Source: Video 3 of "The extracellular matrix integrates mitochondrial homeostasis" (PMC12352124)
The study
The authors alter the extracellular matrix of cultured human fibroblasts (the paper names BJ fibroblasts) by overexpressing or knocking out TMEM2, a cell-surface enzyme that cuts hyaluronan, and test how the cells cope with different stresses.

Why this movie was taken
Videos 1-3 are cited together for growth in carbohydrate-free medium, a mitochondrial stress, followed with the Incucyte live-cell system. The set most likely compares wild-type, TMEM2-overexpressing and TMEM2-knockout cells. The caption gives no genotype; from the likely order this one may be the knockout, but that is unsure. It is a single panel of label-free, greyscale transmitted-light images with no fluorescent marker. The field is 1.75 x 1.29 mm; scale bar 400 µm. The printed clock runs from 2d 16h to 5d 20h, with about 20 distinct frames, so probably one every 4 h. What the clock's zero refers to is not stated.

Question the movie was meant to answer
How do the number, shape and survival of the cells in this field change over about three days in this medium?

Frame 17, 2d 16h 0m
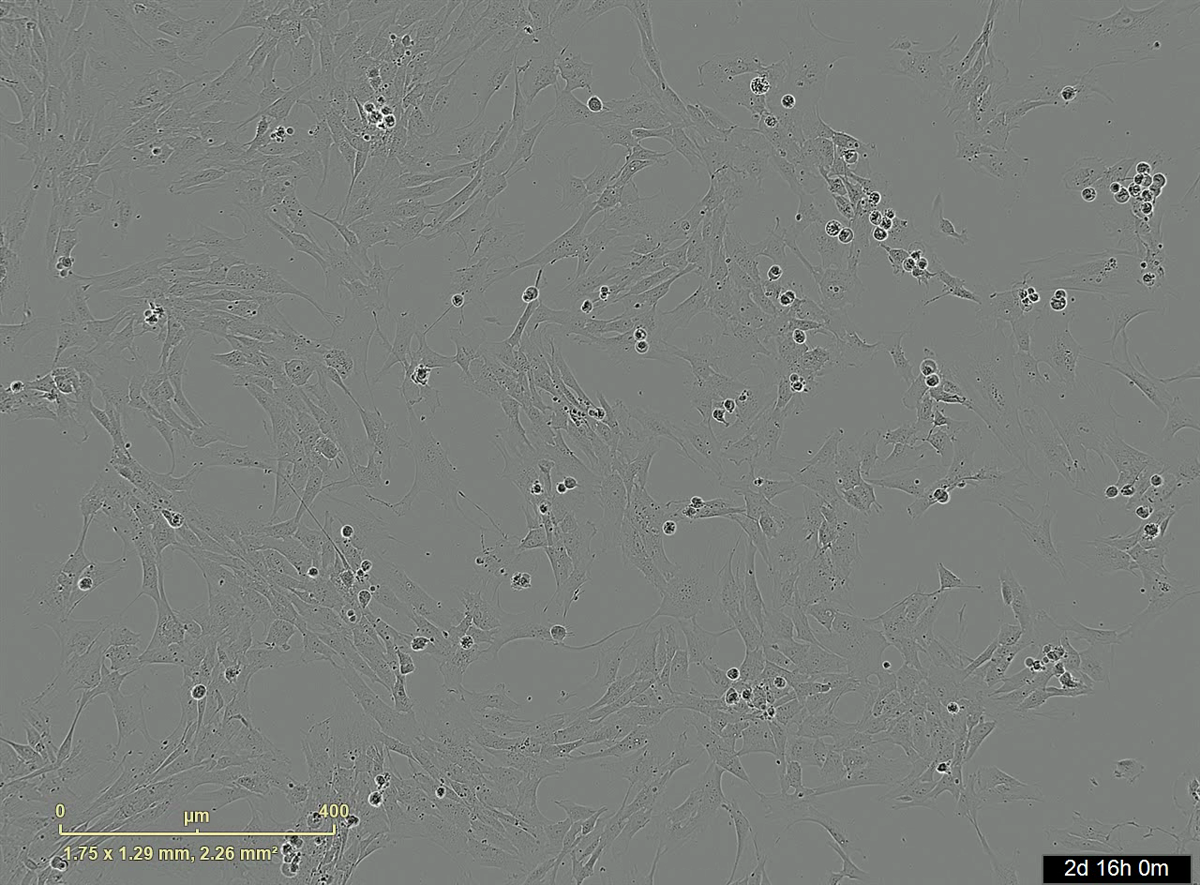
These are human fibroblasts, connective-tissue cells that stay alive and flat by gripping the substrate through integrin adhesions and pulling on it with actin stress fibres. They also secrete matrix, including hyaluronan, a long sugar polymer. The study treats TMEM2 as a cell-surface enzyme that cuts it, although one report found that human TMEM2 regulates hyaluronan metabolism without cutting it directly (PMC10276149). Cultured fibroblasts normally draw much of their ATP from glycolysis. Without carbohydrate they must lean on mitochondria burning glutamine, other amino acids and fatty acids, so the medium tests how well respiration can carry them. This panel's genotype is not stated.

At this point most cells still hold adhesion and tension: they are thin, spread and spindle-shaped or polygonal, lying side by side in streams, with cell-free gaps that leave room to grow. Many contain dark granules, possibly lysosomes, autophagic vacuoles or lipid droplets, which label-free contrast cannot distinguish. Several dozen cells have rounded up and become refractile, singly or in clusters, and this loss is recent. The recording starts at 0d 0h, and until 2d 0h the cells expanded from covering about half of the field to nearly four-fifths, with only scattered round cells. Expansion then stalled, and rounding began between about 2d 4h and 2d 8h and has climbed since. A few round cells could be mitotic, but the lumpy clusters are more probably dying or detached cells. The shared onset suggests a common trigger, perhaps exhausted reserves or a change of medium; the frames do not show which.

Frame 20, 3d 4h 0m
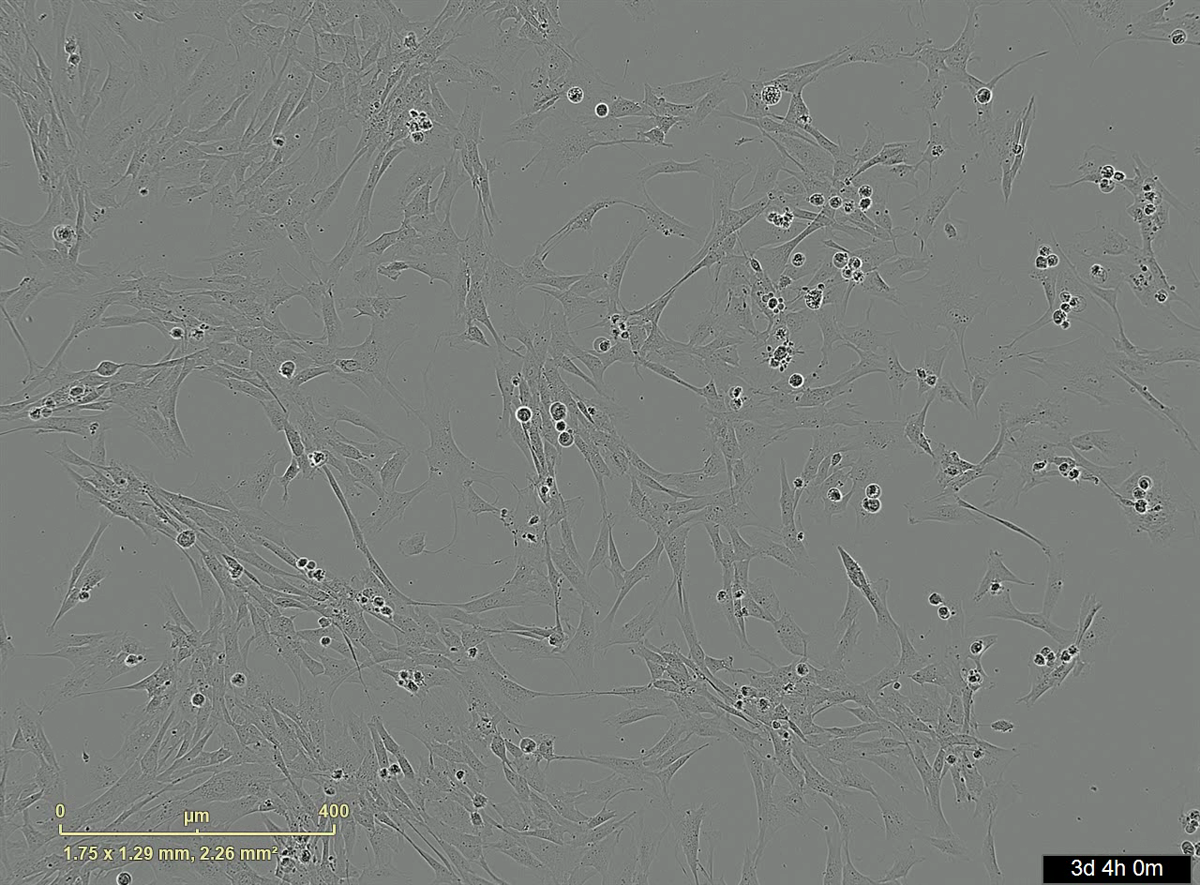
The attached fibroblasts are still energetic enough to crawl and pull. Over these 12 hours they rearrange rather than collapse: cells draw into tighter, more elongated streams, and long, taut processes now bridge groups or border the open spaces. Moving and contracting like this takes continual actin turnover and myosin work, so these cells are still making ATP, presumably largely by respiration. Alignment probably reflects neighbours guiding and tugging each other, though some thinning could also be starved cells retracting their spread edges.

A minority is still failing. Rounded cells increase by roughly a quarter, mostly in the first eight hours, and then level off by 3d 4h, so the wave of rounding that began before 2d 16h is reaching its peak. They persist in clusters across all 12 hours, far longer than a mitosis lasts, which strengthens the reading that most are dying or dead. Some have broken into lumpy, granular fragments, consistent with apoptosis but not proof of it. Clusters shift position, probably carried by the migrating cells beneath. The spread cells do not fill the gaps: they cover about 77% of the field, against 78% at 2d 16h, so any division is not outpacing loss and retraction.

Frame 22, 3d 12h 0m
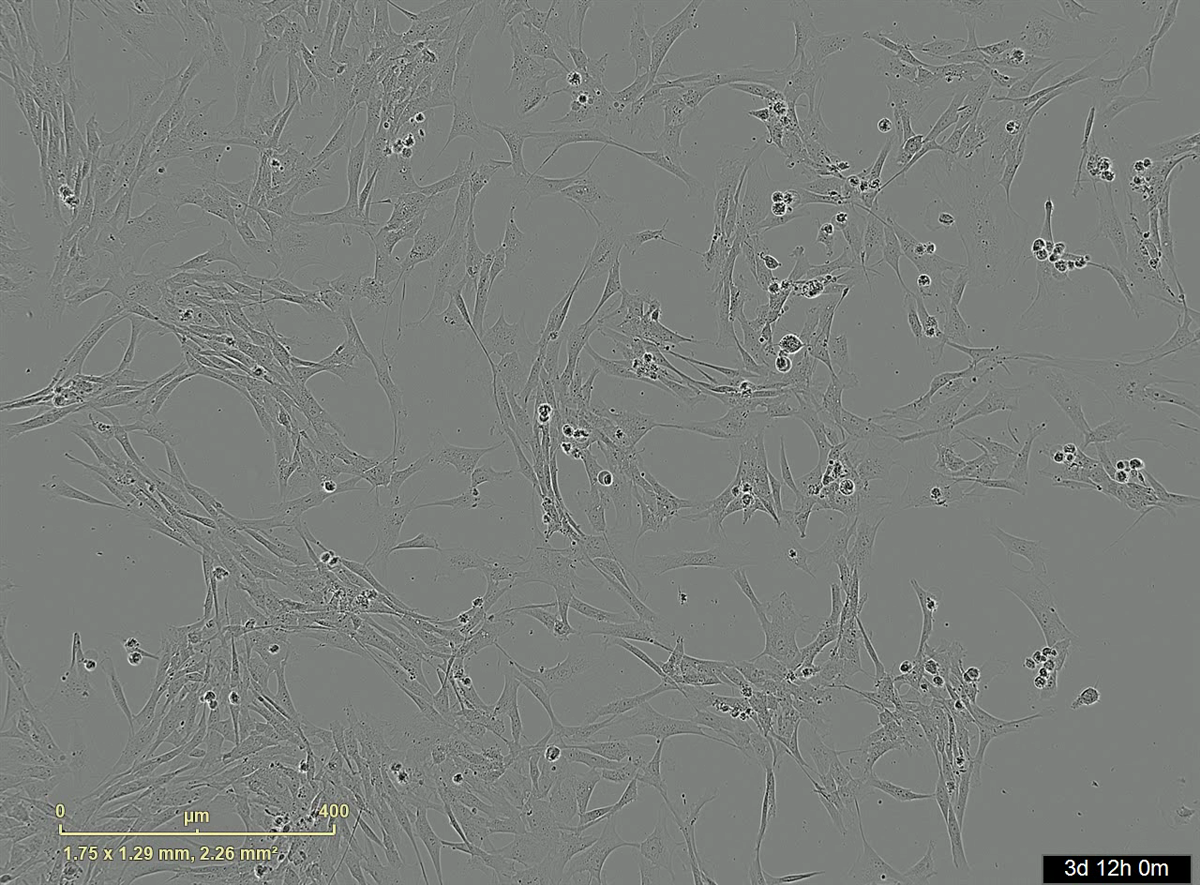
The attached fibroblasts keep gathering into cords, so over these eight hours the layer becomes more of a mesh than a sheet. In the middle of the field, cells that lay loosely at 3d 4h now run side by side as a narrow bundle, and the neighbouring spaces have smooth, curved edges. Such arcs suggest that cells anchored at a few points are pulling along a shared border, probably with actomyosin tension winning over spreading. Stronger cell-cell or weaker cell-matrix grip could do the same, and without a comparison panel neither can be tied to hyaluronan.

The rounded cells and granular fragments increasingly sit on these cords, probably swept along as live cells converge. Living fibroblasts can engulf apoptotic remains, but no uptake is resolved here. The rounded population shows no further increase, so the wave of rounding that peaked around 3d 0h has levelled off well short of the whole culture. The gaps stay open and the covered area is unchanged, so the survivors have not yet begun to replace what was lost.

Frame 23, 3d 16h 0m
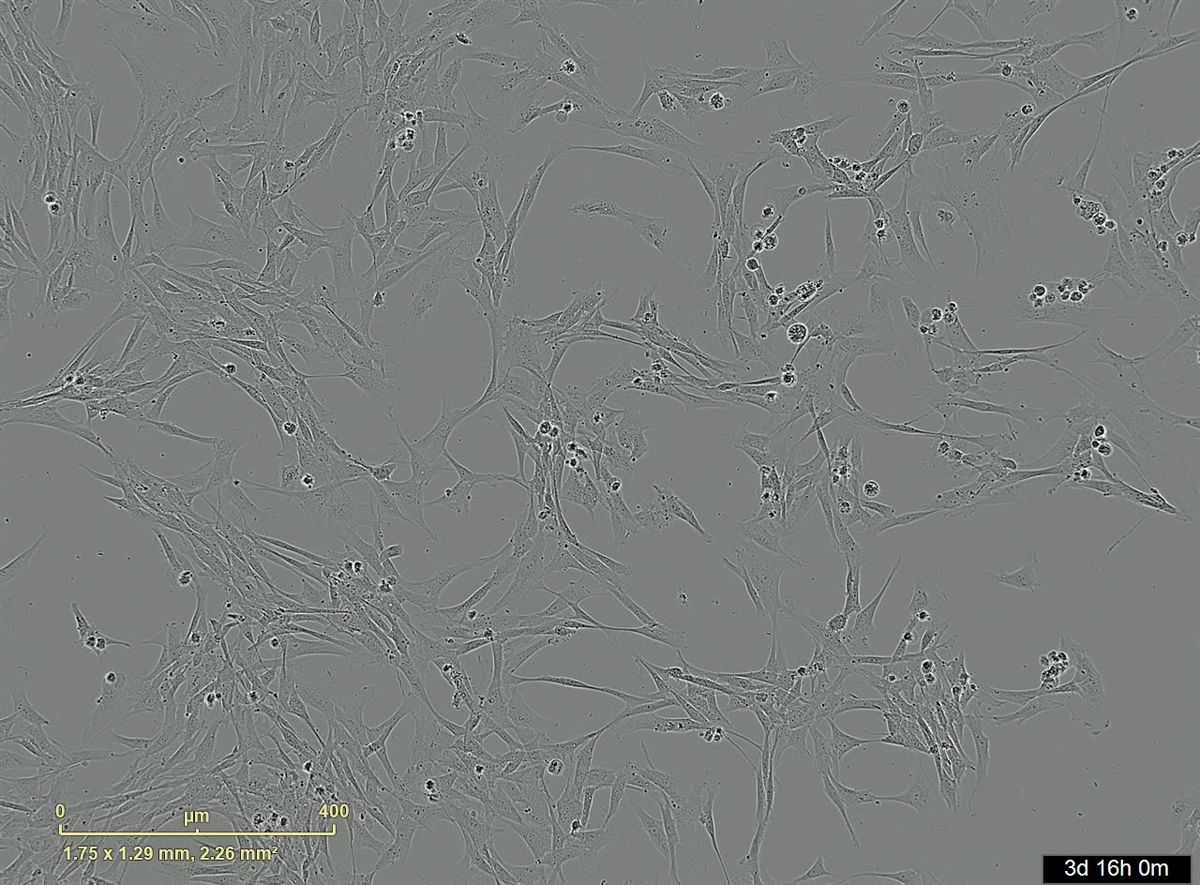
The attached fibroblasts keep rebuilding their network. In four hours, cells on the right go from loosely spread to long, thin spindles bordering rounded gaps, while the central bundle is partly rearranged, its cells fanning out below a new strand. The cords are therefore temporary alignments of crawling cells. Shifts of tens of micrometres mean cells are still making and releasing adhesions, so ATP supply remains adequate for motility.

The rounded bodies behave like passengers: one large, granular cell and its rounded neighbour have moved apart, and a cluster farther right has split into two groups beside a broad, flat cell. Another rounded cell stays put beside a very flat cell but loses its bright rim. Lysis, engulfment or respreading could explain that, and this frame cannot decide. I see no new wave of rounding and no filling of gaps, so survival now looks broadly stable without obvious growth.

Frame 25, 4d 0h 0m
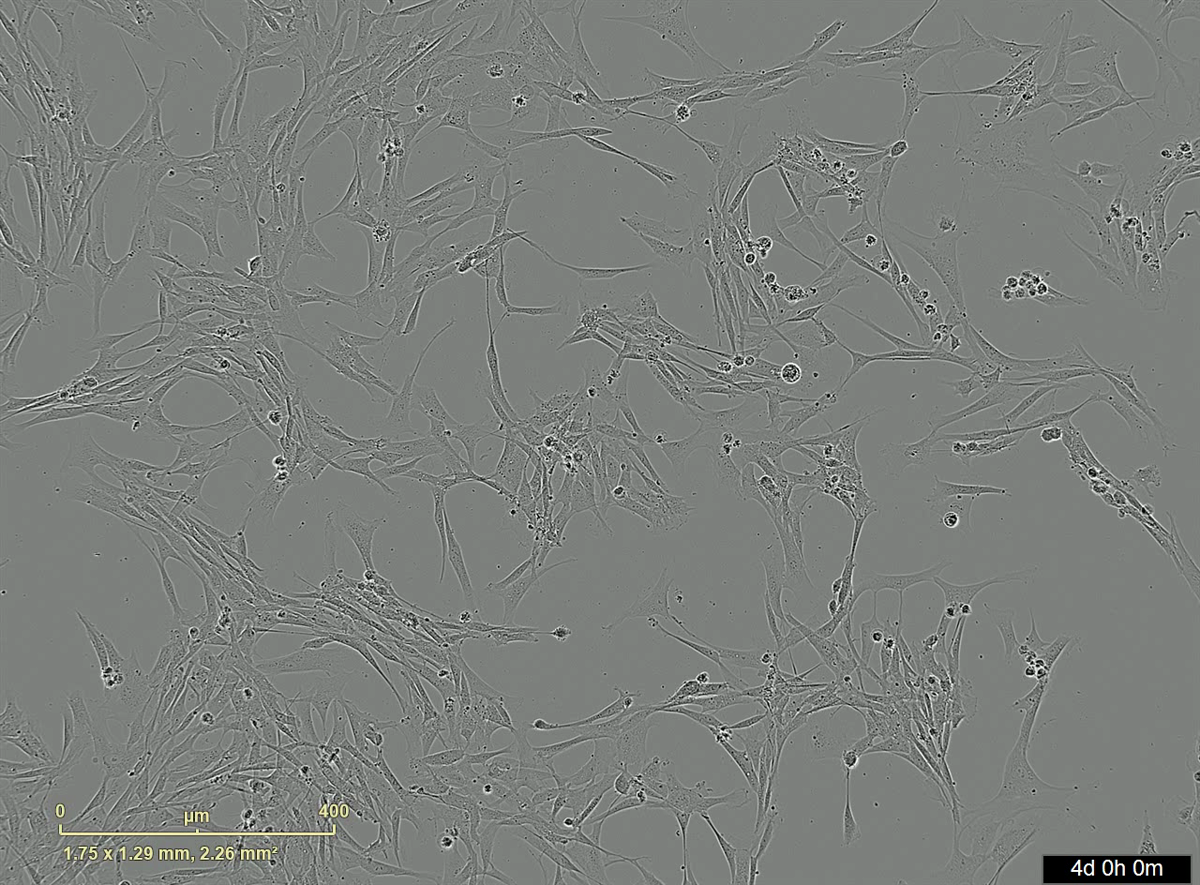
The attached fibroblasts are still remodelling their network, and tension now breaks contacts as well as making them. In the middle of the field, cells linking the central group to the lower layer stretch into long, thin strands, then release or move away, leaving a wider gap and a lower bundle that ends in a point. Actomyosin pull outweighing adhesion would explain this, as would ordinary migration. On the right, other cells line up into a new, narrow cord, so motility continues.

The two groups of rounded bodies have rejoined into one compact cluster, while the broad cell beside them has become a short spindle. That cell probably gathers them by pulling on shared contacts; uptake is not resolved. The rounded cell that lost its bright rim is now small, ragged and granular, which makes respreading unlikely and favours degeneration. Rounded cells show no clear surge, and open spaces are not filling, so the culture looks stressed but mostly surviving, without evident net growth.

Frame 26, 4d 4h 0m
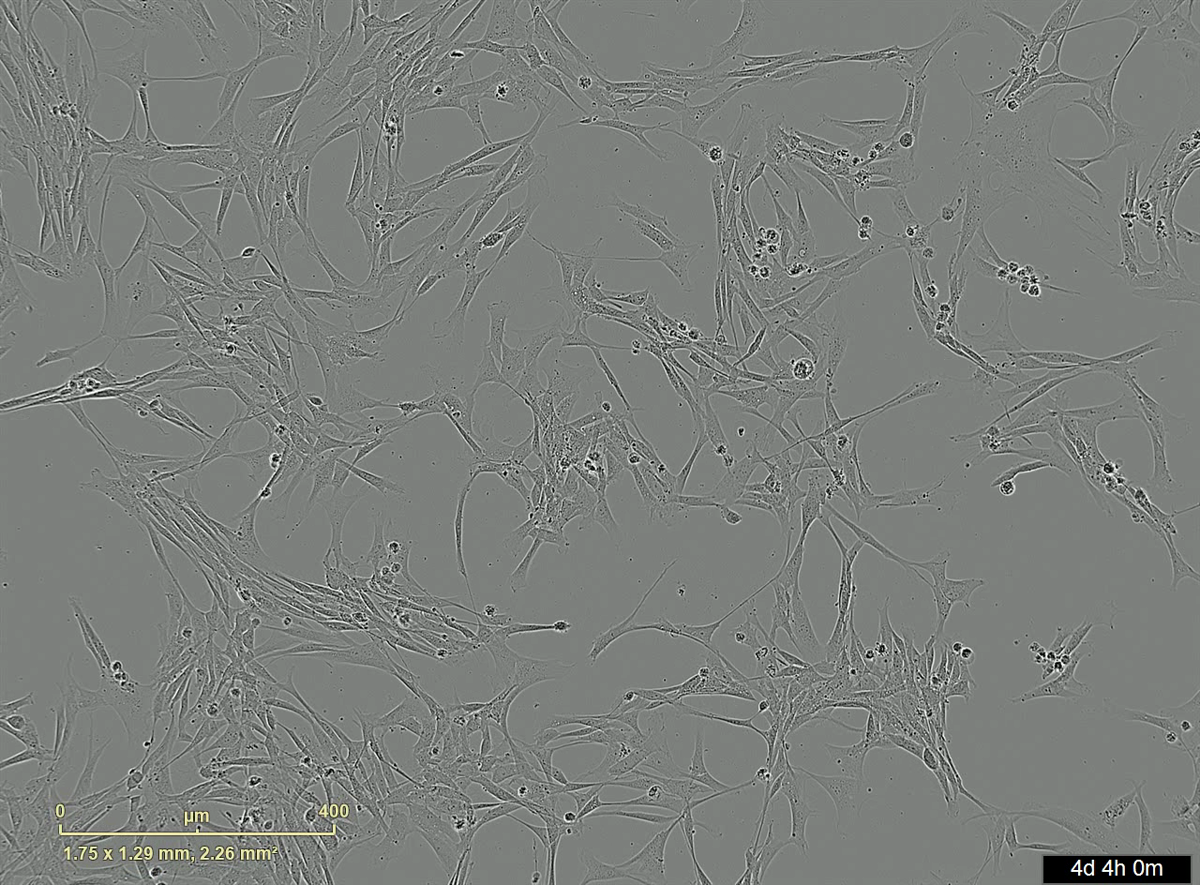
The attached fibroblasts keep swapping contacts, so the network is re-tensioned without an obvious loss of cells. To the right of the central group, the long processes that joined it to the neighbouring cord have gone, leaving a broad gap. Below, a cell now reaches into open space with a long, thin arm, and others stretch toward the lower network. Release and new extension in the same four hours point to ongoing adhesion turnover and actomyosin pull, which argues against a general energy failure. At lower right, a long cell carrying rounded bodies has shortened markedly, probably by retracting its tail; migration or stress could each cause this.

The large rounded cell in the centre remains round, bright-rimmed and coarsely granular, longer than mitosis usually takes, so degeneration is likelier, though still unproven. The compact cluster remains beside a spindle that is now longer, so that cell is still active. Neither a death surge nor clear net growth is visible.

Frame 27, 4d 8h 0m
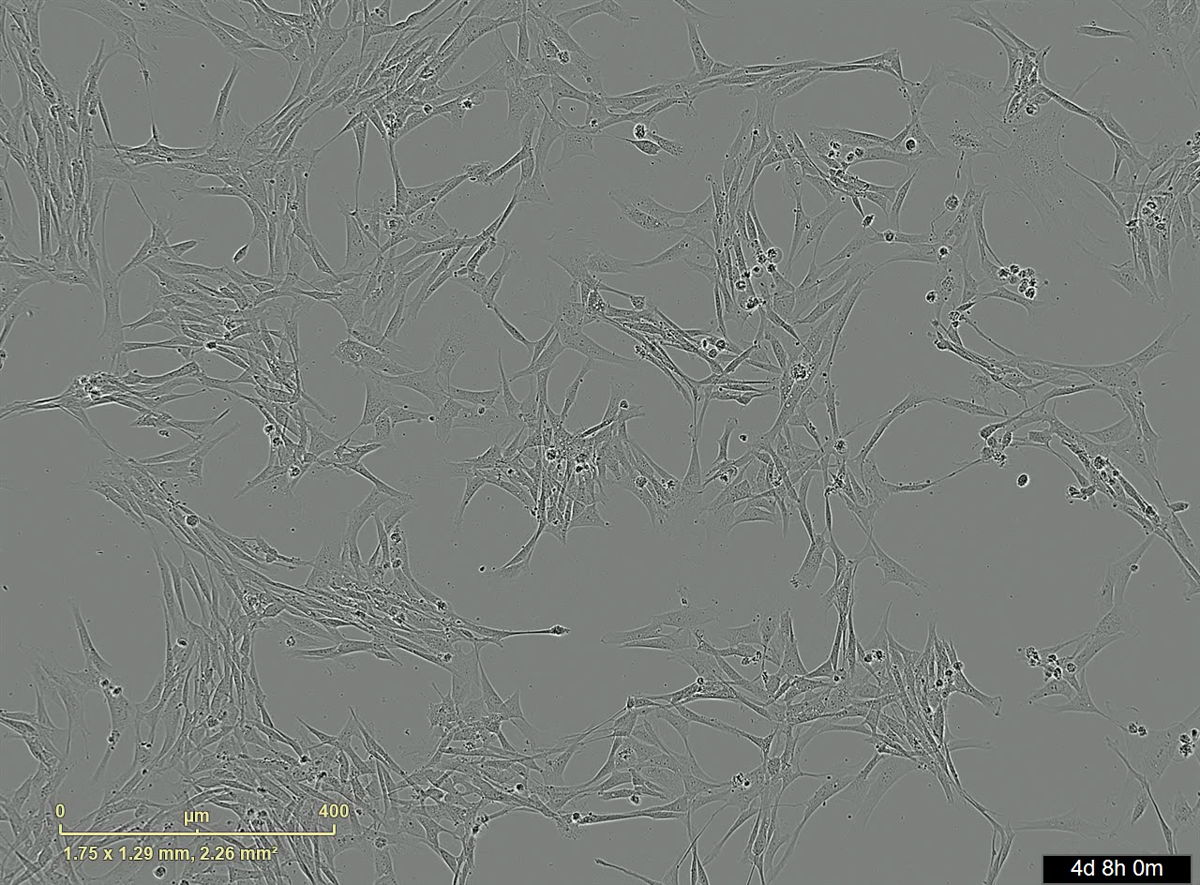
The attached fibroblasts rebuild connections they had just lost, so the network's breaks are reversible. To the right of the central group, elongated cells now arch across the gap left at 4d 4h and meet the neighbouring cord, enclosing a rounded space. Nearby, the cell that had sent a long, thin arm into open space no longer shows it, and broader cells occupy that edge. Forming and withdrawing protrusions within four hours needs continuing actin and adhesion turnover, so these cells still have usable ATP.

The large, granular rounded cell in the centre has lost its smooth, bright rim and become a ragged, granular mass over spread neighbours. This strengthens the case for degeneration over mitosis: no pair of daughter cells appears. An adjoining spread cell contains bright vesicles, which could be engulfed remains or its own vacuoles; uptake is not resolved. Other rounded clusters persist without an evident surge, and gaps remain open, so losses look individual rather than synchronised, with no clear net growth.

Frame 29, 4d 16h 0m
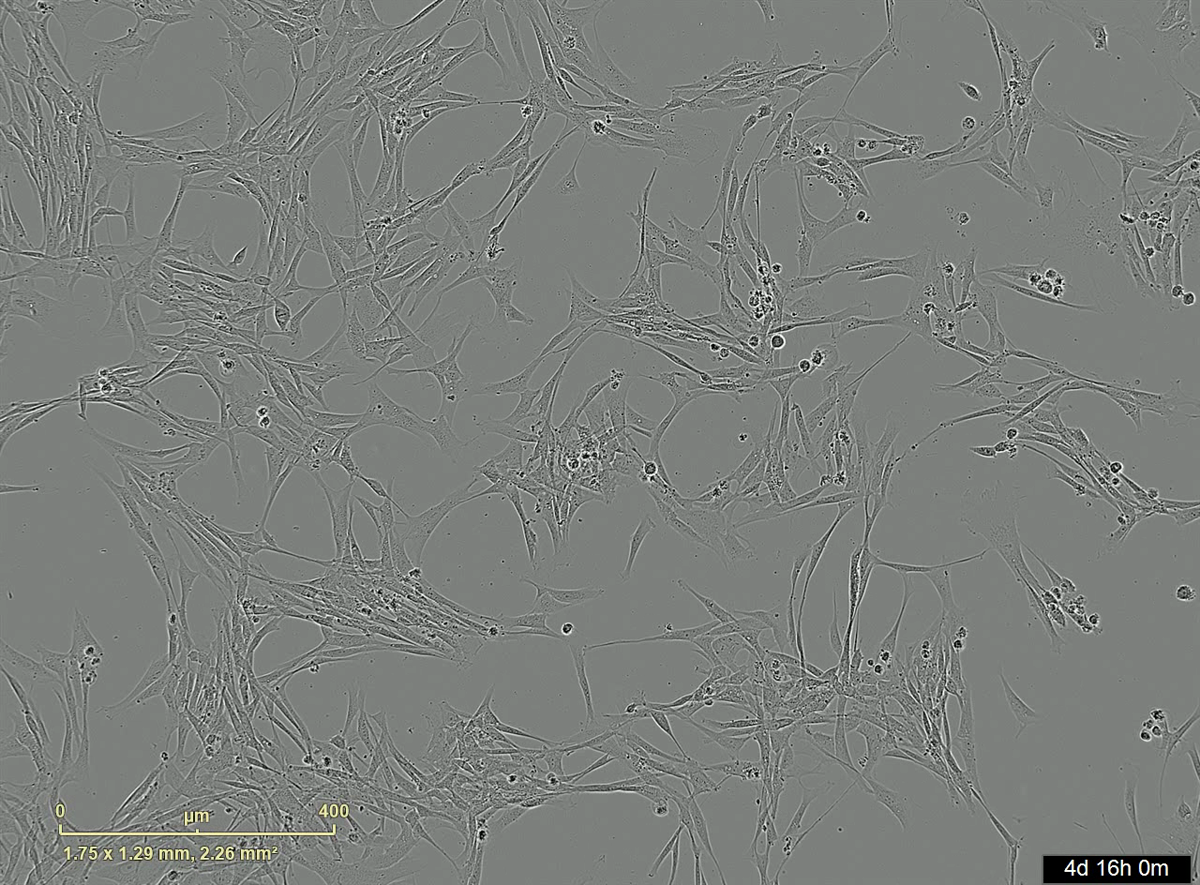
The attached fibroblasts still make and break tension-bearing links, and a new bridge lasts only hours. Left of the central bundle, spread cells first join into a long arch around an open space. Four hours later that arch has parted, leaving a shorter, polygonal cell at the left edge and an upright spindle with a free tip. Below the bundle, cells pull into another smooth arc around a rounded gap. The lower-left bundle and lower network also reach toward each other, nearly closing their gap. Adhesion turnover and actomyosin pull therefore continue, presumably supported by respiration.

A few smooth, bright-rimmed round cells now sit by the central bundle and the group below it. They could be entering mitosis or newly dying; no daughters are visible to decide. The ragged mass persists, so it has not been cleared. At lower right, the cord has shortened and open space has widened, suggesting retraction, migration or local loss, but not field-wide collapse.

